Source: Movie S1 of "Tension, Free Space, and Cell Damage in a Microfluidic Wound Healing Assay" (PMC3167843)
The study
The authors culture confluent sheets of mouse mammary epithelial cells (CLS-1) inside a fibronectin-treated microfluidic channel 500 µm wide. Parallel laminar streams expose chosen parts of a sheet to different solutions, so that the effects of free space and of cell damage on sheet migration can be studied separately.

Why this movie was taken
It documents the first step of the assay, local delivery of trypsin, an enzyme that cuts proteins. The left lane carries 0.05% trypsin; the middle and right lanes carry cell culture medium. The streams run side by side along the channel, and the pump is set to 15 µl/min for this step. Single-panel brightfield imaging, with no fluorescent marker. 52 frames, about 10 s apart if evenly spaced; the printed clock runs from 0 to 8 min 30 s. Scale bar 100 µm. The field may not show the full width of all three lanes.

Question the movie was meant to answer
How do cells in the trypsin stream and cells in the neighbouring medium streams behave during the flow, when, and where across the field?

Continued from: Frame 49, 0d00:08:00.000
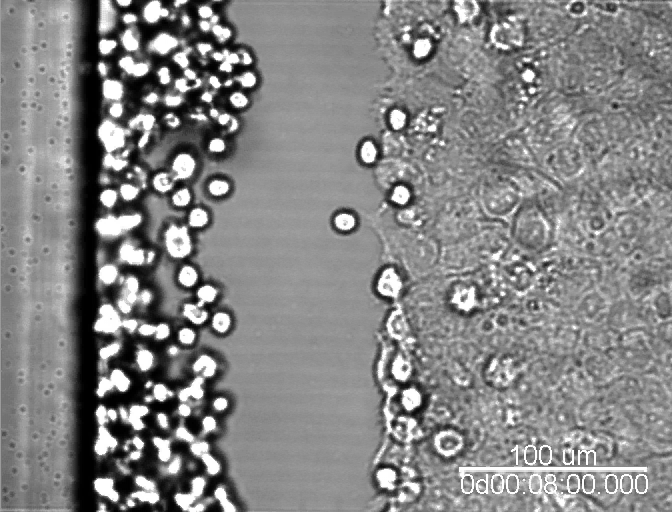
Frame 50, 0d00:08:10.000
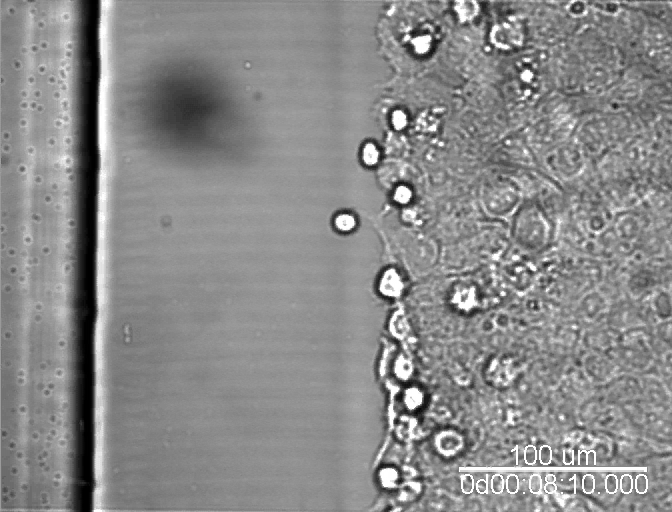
Trypsin has now weakened the whole wall-side population so far that it gives way together: within 10 s every rounded cell and clump between the wall and about 85 µm out is gone, leaving bare floor. Earlier cells left singly or in small groups, so such complete loss suggests a chain reaction, in which the jammed mass or a clump from upstream dragged neighbours off their last bonds. A brief surge in flow could also do it, and 10 s sampling cannot separate the two. The dark blur over the cleared lane was there before treatment, beneath or above the cells, so it is not a detached clump.

The lone round cell about 130 µm from the wall does not move. It probably met less enzyme, and may have escaped the colliding cells. Border cells shift about 1 µm toward the sheet in the same 10 s, so the edge is still recoiling at its fastest pace. The medium-side sheet stays flat and joined, now facing an almost cell-free lane. No flattened cell remains there, so whether fibronectin survives on that floor cannot be seen.

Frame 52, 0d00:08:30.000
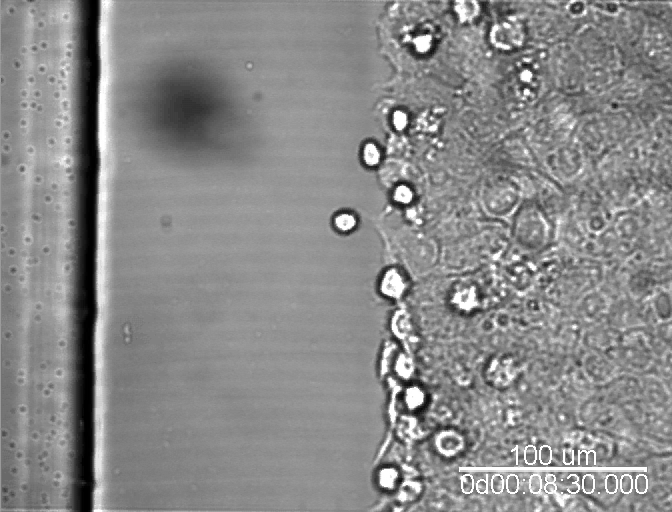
Trypsin has left almost nothing to release in its lane, so the system is nearly at rest: between 8:10 and 8:30 no cell detaches and none settles on the bare floor. The lone round cell about 130 µm from the wall stays put, so a few surviving bonds, or slower flow close to the floor, must still let it resist the stream. Border cells draw only about 0.3–0.8 µm farther toward the sheet in 20 s, after about 1 µm every 10 s until the lane cleared, and one near its lower margin becomes a more distinct oval. Such an abrupt stop, just as the piled cells vanish, suggests that the pile or a change in flow had been pushing enzyme toward the border, though tension running out cannot be excluded.

The sheet in medium keeps its flat, joined cells and an edge about 150 µm from the wall, despite losing every neighbour beyond its border. Over 8.5 min, then, enzyme at the fringe and the new free space together produced edge recoil but no visible forward migration. That is no surprise: in the authors' companion movie of another trypsin-cleared sheet, the edge advances only about 13 µm in three hours.

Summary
Mammary epithelial cells stay flat because adhesions to floor and neighbours resist actomyosin tension. In other cells, trypsin severs cell-matrix adhesions and the speed of retraction follows contractility (PMC4157833), and partial loss of adhesion also triggers active, actomyosin-driven rounding (PMC10165398), so the changes here probably combine both; no molecule was imaged. The sheet is intact at 0:00. From about 0:30, cells on the wall side contract and gaps open; many are rounded by 2:10, held by thin fibres, which fail mainly between 2:40 and 3:50. Border cells contract later, and the sheet edge recoils in two phases: from about 124 µm from the wall at 2:50 to 142 µm at 5:20, a near pause until about 6:10, then faster again from 6:40 to 8:10, reaching about 151 µm. Rounded cells mostly stay put, while wall-side clumps shift from about 4:50. Mid-lane cells creep from 6:20, release abruptly from 7:30, and nearly all the rest leave between 8:00 and 8:10, when the recoil also nearly stops. By 8:30 the lane is almost bare, with one round cell left about 130 µm from the wall. The medium-side sheet remains flat and joined. The dark blur over the lane was present from the start, so it is not a detached clump.

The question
The movie answers this clearly for the trypsin lane and its immediate neighbour. Cells within roughly 130–150 µm of the wall contract (0:30–1:00), round (mostly by 3:50), resist flow for minutes, then detach, mostly by 8:10. Cells in neighbouring medium stay spread and joined throughout; those at the border recoil or round later. Frames 0:00, 3:50, 5:50, 7:40 and 8:30 show this sequence. The answer is partial in other respects: trypsin itself is invisible, so the lane boundary is inferred from cells. The field reaches only about 310 µm from the wall, so if the three lanes are equal the right lane lies outside it. Free space and enzyme act together at the border, so their effects are not separated here. Forward migration into the free space was not visible by 8:30.

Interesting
1. Recoil reaches several rows into the sheet. From 1:20 to 8:30 the sheet moves away from the wall by about 12 µm at 164 µm, 6 µm at 174 µm, 4 µm at 185 µm and about 1 µm at 196–206 µm, with nothing measurable at 250 µm. Tension may therefore be shared over some 40–50 µm. The movement is certain, its cause less so; track nuclei with and without blebbistatin, alongside traction imaging.

2. Rounding precedes release by minutes, and final clearance is collective. Residual bonds may persist until collisions drag cells away. The delay is certain; the cause is a guess. The border's second recoil speeds up while cells pile along the wall and nearly stops once they leave, so the pile may have deflected the enzyme stream toward the sheet. Test with sparse versus dense cultures, faster imaging and dye marking the trypsin stream.

3. Border cells round but remain, and by 8:30 a thin, taut-looking strand follows the lower sheet margin. It could be an actin cable, stretched cell edges or matrix. Low confidence; test with live F-actin, E-cadherin and fibronectin labels.

